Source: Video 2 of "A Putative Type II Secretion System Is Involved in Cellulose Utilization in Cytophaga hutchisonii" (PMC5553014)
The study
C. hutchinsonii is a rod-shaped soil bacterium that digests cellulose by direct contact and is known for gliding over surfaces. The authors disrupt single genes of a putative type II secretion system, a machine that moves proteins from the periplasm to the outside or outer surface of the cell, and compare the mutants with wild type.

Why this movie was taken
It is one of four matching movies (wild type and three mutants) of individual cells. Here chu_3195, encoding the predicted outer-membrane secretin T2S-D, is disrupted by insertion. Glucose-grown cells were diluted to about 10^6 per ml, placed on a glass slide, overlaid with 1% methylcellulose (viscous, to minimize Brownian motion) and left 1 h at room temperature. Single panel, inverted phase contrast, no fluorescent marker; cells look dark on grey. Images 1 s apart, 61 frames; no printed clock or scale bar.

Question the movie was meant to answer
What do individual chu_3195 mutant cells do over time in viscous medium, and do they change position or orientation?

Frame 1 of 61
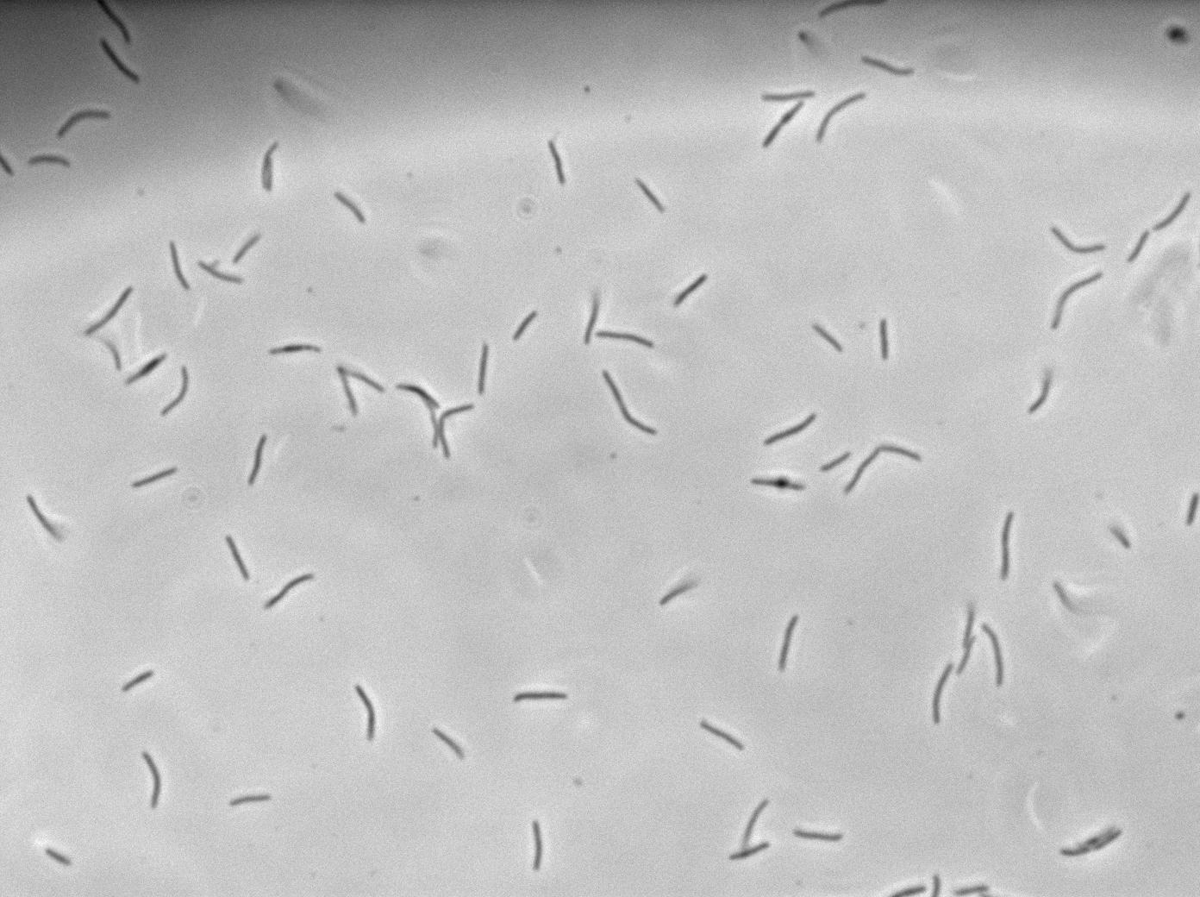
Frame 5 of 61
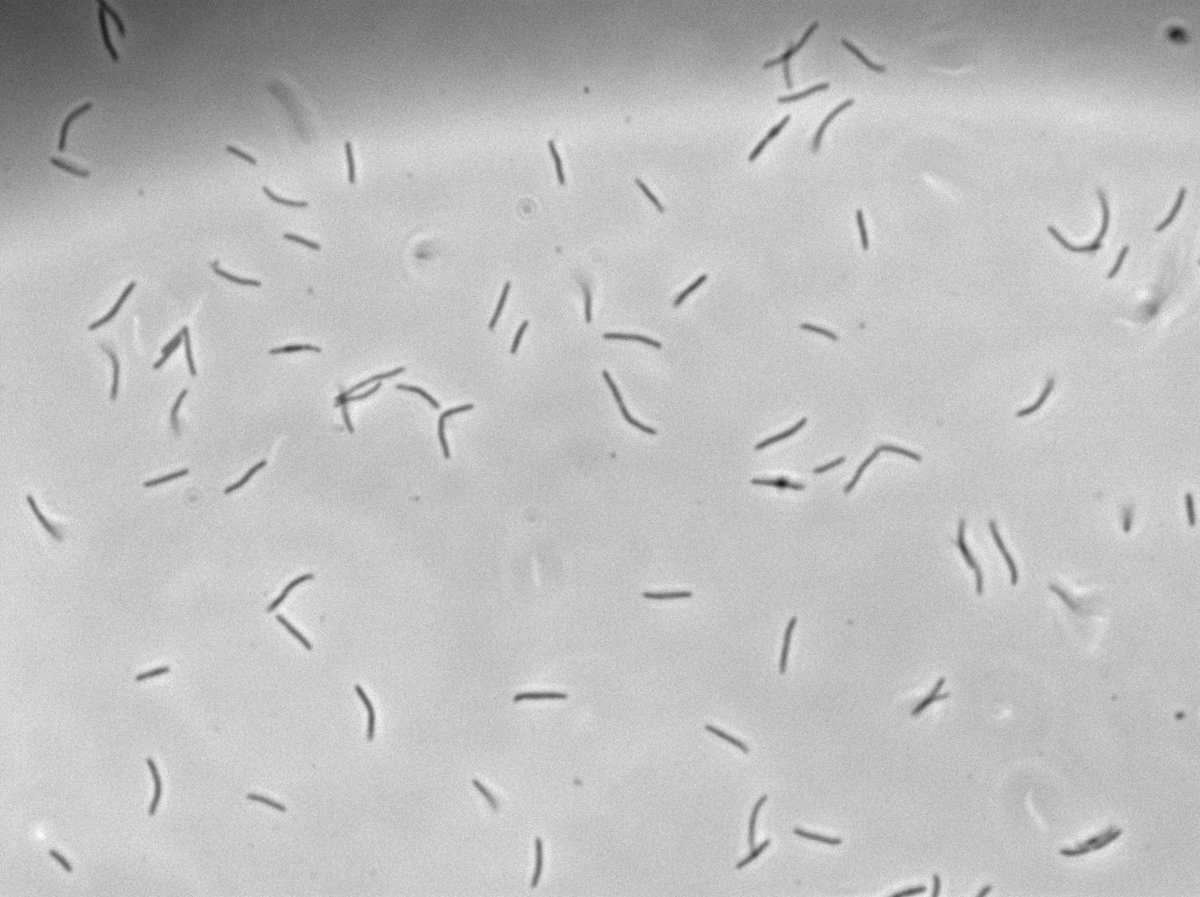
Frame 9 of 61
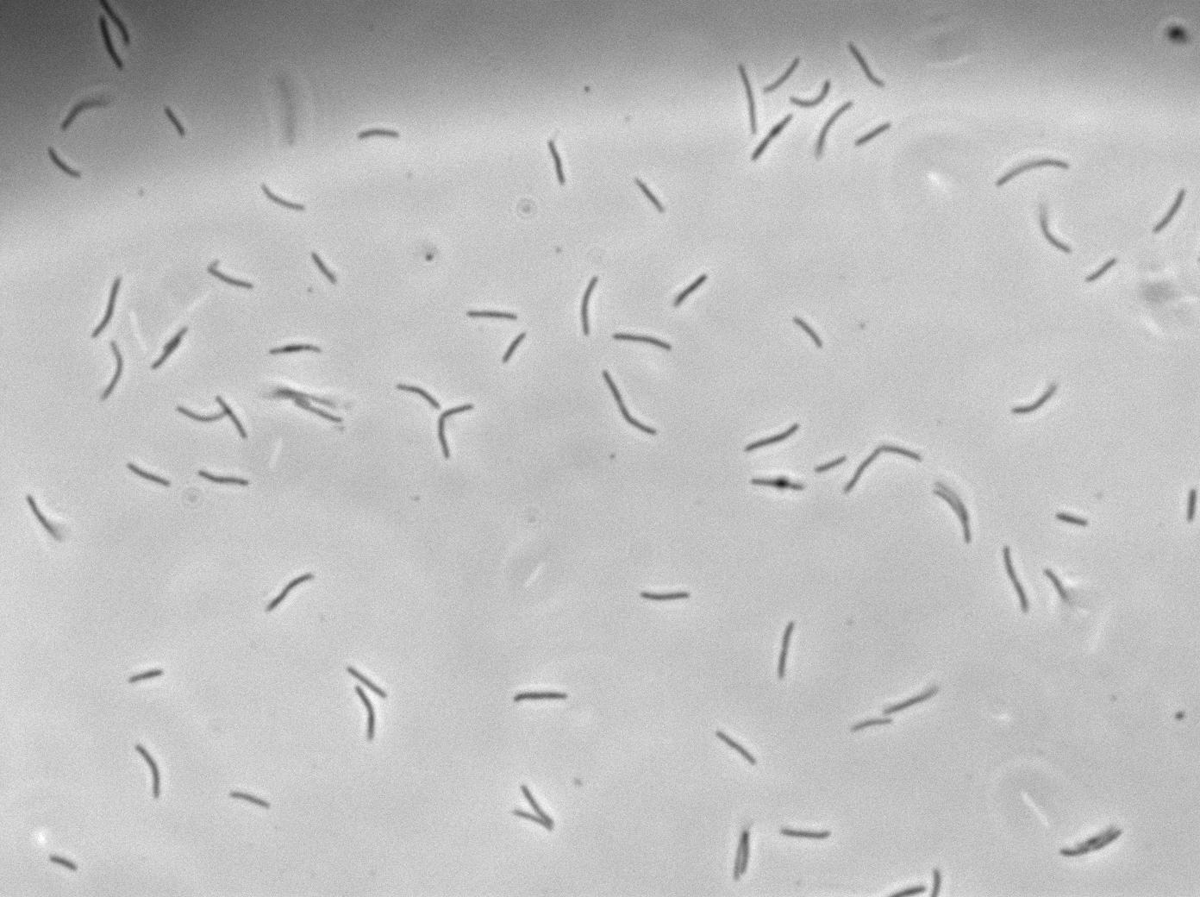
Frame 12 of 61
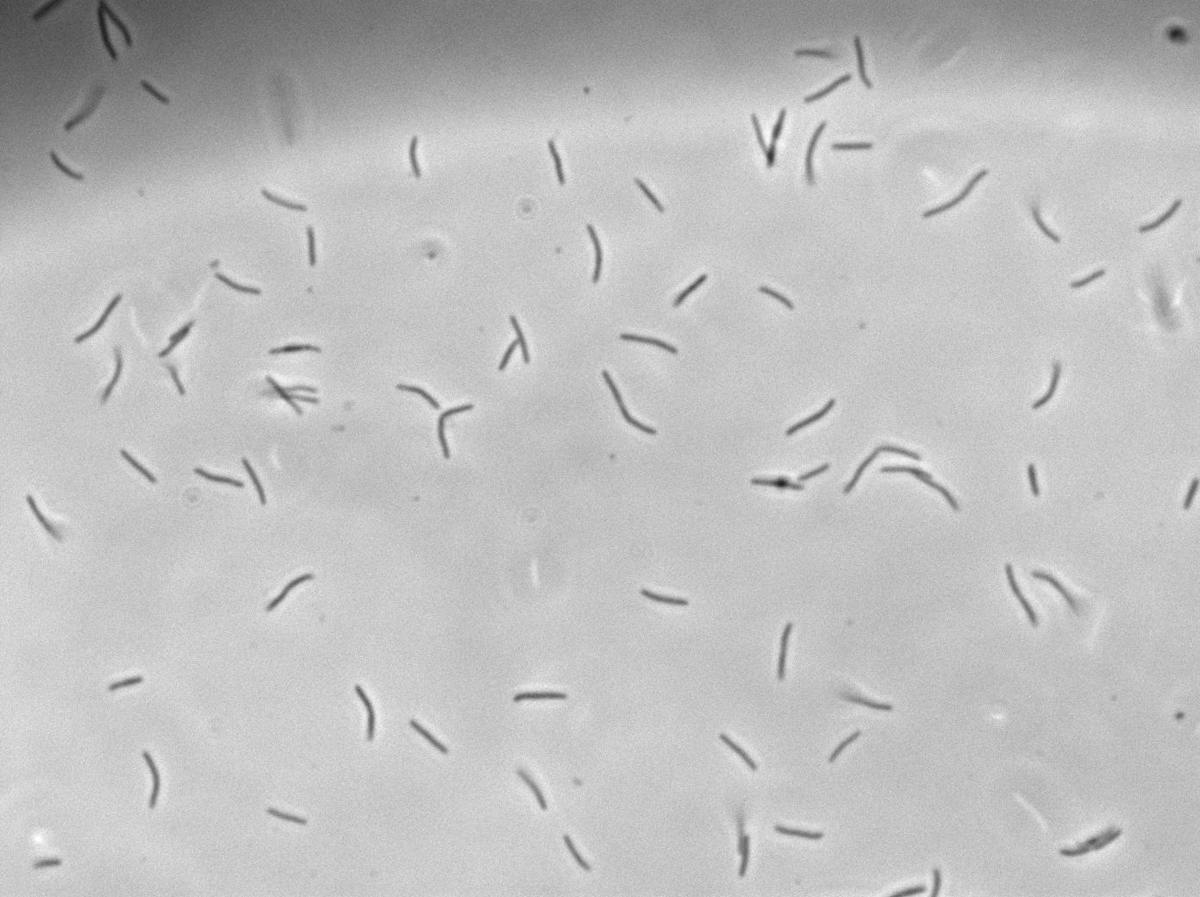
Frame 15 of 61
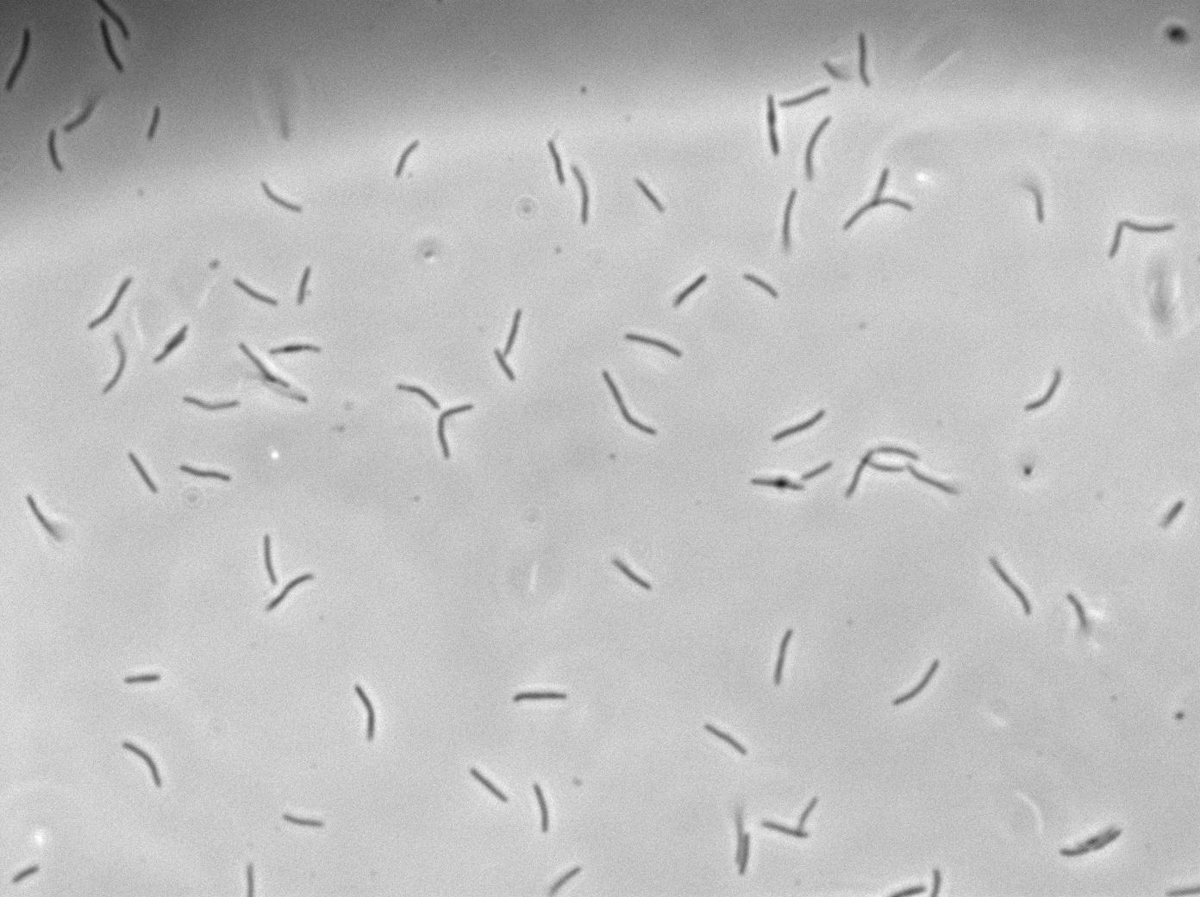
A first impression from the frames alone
The raised pole becomes the leading pole: cells glide off the way their lifted end pointed. The short cell seems to have four raised episodes, not three, because it already looks tilted in frames 1-5 with its blurred end pointing up and left. It then lies flat and glides up-left (6-13). Its next tail points left or up-left (18-30) and it glides left (31-37). The third tail points right (42-43) and it glides right (46-50). The fourth points right (55-58) and it leaves right (59-61). The long rod lifts its upper end and then glides upward (57-59). The notes record standing and gliding separately but not this link. Inference: the held pole is preferentially the trailing one, so motor polarity may survive standing or be set by the tether. With five episodes in two cells, chance remains possible.

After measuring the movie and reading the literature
Raised end does not reliably predict departure direction
Two bacteria did glide away in the direction their lifted end pointed, but a count over four movies gave 12 such departures against 17 the other way, so there is no reliable rule, although a weak tendency cannot be excluded.

What could not be tested comes first: no second person scored the events blind, and no adhesin or motor is visible, so neither a small bias nor any mechanism can be decided from these movies.

Cytophaga hutchinsonii cells glide on glass and sometimes stop with one end stuck and the other lifted, seen as a blurred, pale end. The first reader noticed that a short mutant cell and a longer rod glided away toward the side where the lifted end had pointed, and inferred that the held pole is preferentially the rear pole.

The description is right for those two cells, in 5 of 5 episodes. The short cell is tracked over frames 1-35 and can be followed by eye to frame 61. The long rod behaves alike. In the four arrivals that can be followed, the lifted pole had already been the front pole. The short cell never visibly reversed, so its four episodes are close to one observation.

The needed test is to score many events. I tracked cells in all four movies, inspected tilt-to-flat strips, and scored departure by movement of the held pole half a body length from its anchor, which leaves out the fall itself. Of 36 cleaned events, 12 left raised end first, 17 held end first and 7 did neither (p=0.46); without three doubtful events, 12:14. The same measure recovers the reader's cases. In this mutant it is 6:4, with four of the six from the short cell. Three other cells plainly leave held end first: two wild type and one chu_3198.

One count goes against me. Keeping only departures I find plain by eye, the tally is about 14 raised-first to 5 held-first (p=0.06 by hand), or 11:5 with the short cell counted once (p=0.21). It was not blind, and the automatic score counts some small slides as departures. So a strict rule is excluded, while a mild preference is unproven rather than disproved. The mutant versus wild-type contrast is post hoc, from one field each, and I make no claim about the gene.

In the passages returned, the source paper says only that individual motility looks like wild type; the movie legends and Figure 7 add nothing on this. Frequent direction switches reported in Flavobacterium johnsoniae fit departures either way; applying that here is inference.

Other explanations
1) Strict rule: held pole trails, raised pole leads. FOR: 5 of 5 episodes in two cells, plus a third main-movie cell at frames 5-12. AGAINST: 17 of 29 scored events, three unmistakable by eye. Under 5%.
2) Weak preference, or persistence of direction in some cells. FOR: by-eye 14:5; no visible reversal in the short cell over 61 frames. AGAINST: automatic 12:17; reversed sense in 39-49% of successive axial steps of flat cells at 1 s spacing (includes jitter and segmentation error). About 20%.
3) Fall geometry: lying down moves the centre toward the raised end. It affects only the first flat frame; both named cells then travel about one to several body lengths, so it does not explain them. About 3%.
4) Strain difference: chu_3195 6:4 versus wild type 0:7, Fisher p=0.035. Post hoc, four of the six are one cell, one field per strain, some wild-type calls are weak or ambiguous. Not claimed.
Artefacts: main-movie drift at most 0.2 px at sampled frames and no identical successive frames; wild-type frame 1 is offset about 3 px. One pole blurs while neighbours stay sharp, so not a focus jump.

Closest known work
Nearest opened: PMC9870892 (passages). Flavobacterium johnsoniae SprB adhesins travel pole to pole, those moving to the lagging pole are inferred to propel the cell, and cells often switch direction. Same: a gliding Bacteroidetes cell with reversals. Differs: another species, no tilt-to-flat scoring in the passages read. PMC8986121 (passages): proton-driven gliding motors; nigericin-treated cells jiggle in place; no pole standing returned. PMC5879114 (passages): F. columnare single-cell movement; no pole standing returned. PMC12239597 (abstract only, a check, not opened): control of T9SS rotation direction. PMC5553014 (source, passages opened). Pole pivoting and flipping in gliding Cytophaga is classical to my recollection, not verified here. Left as new: only the count itself, a mostly negative result.

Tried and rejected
The first automatic scorer gave 25 of 48 raised-first in the main movie and 21 of 50 in wild type, but included merges and meeting cells. The gallery by eye looked like a raised-first majority, which the anchor-based score did not uphold. That score has faults of its own: it counts short slides and pivots (6, 7, 10) as departures, and end identity is doubtful in 33, 34 and 50. By eye 34, 50 and 69 are raised-first and 126 held-first, where the code says otherwise or neither. The short cell's track is lost at frame 36, so its later episodes rest on visual following; episode 3 and the long rod were added to the list by hand. Not run: blind second scoring. Cannot be run on these files: imaging of adhesins at the held pole.

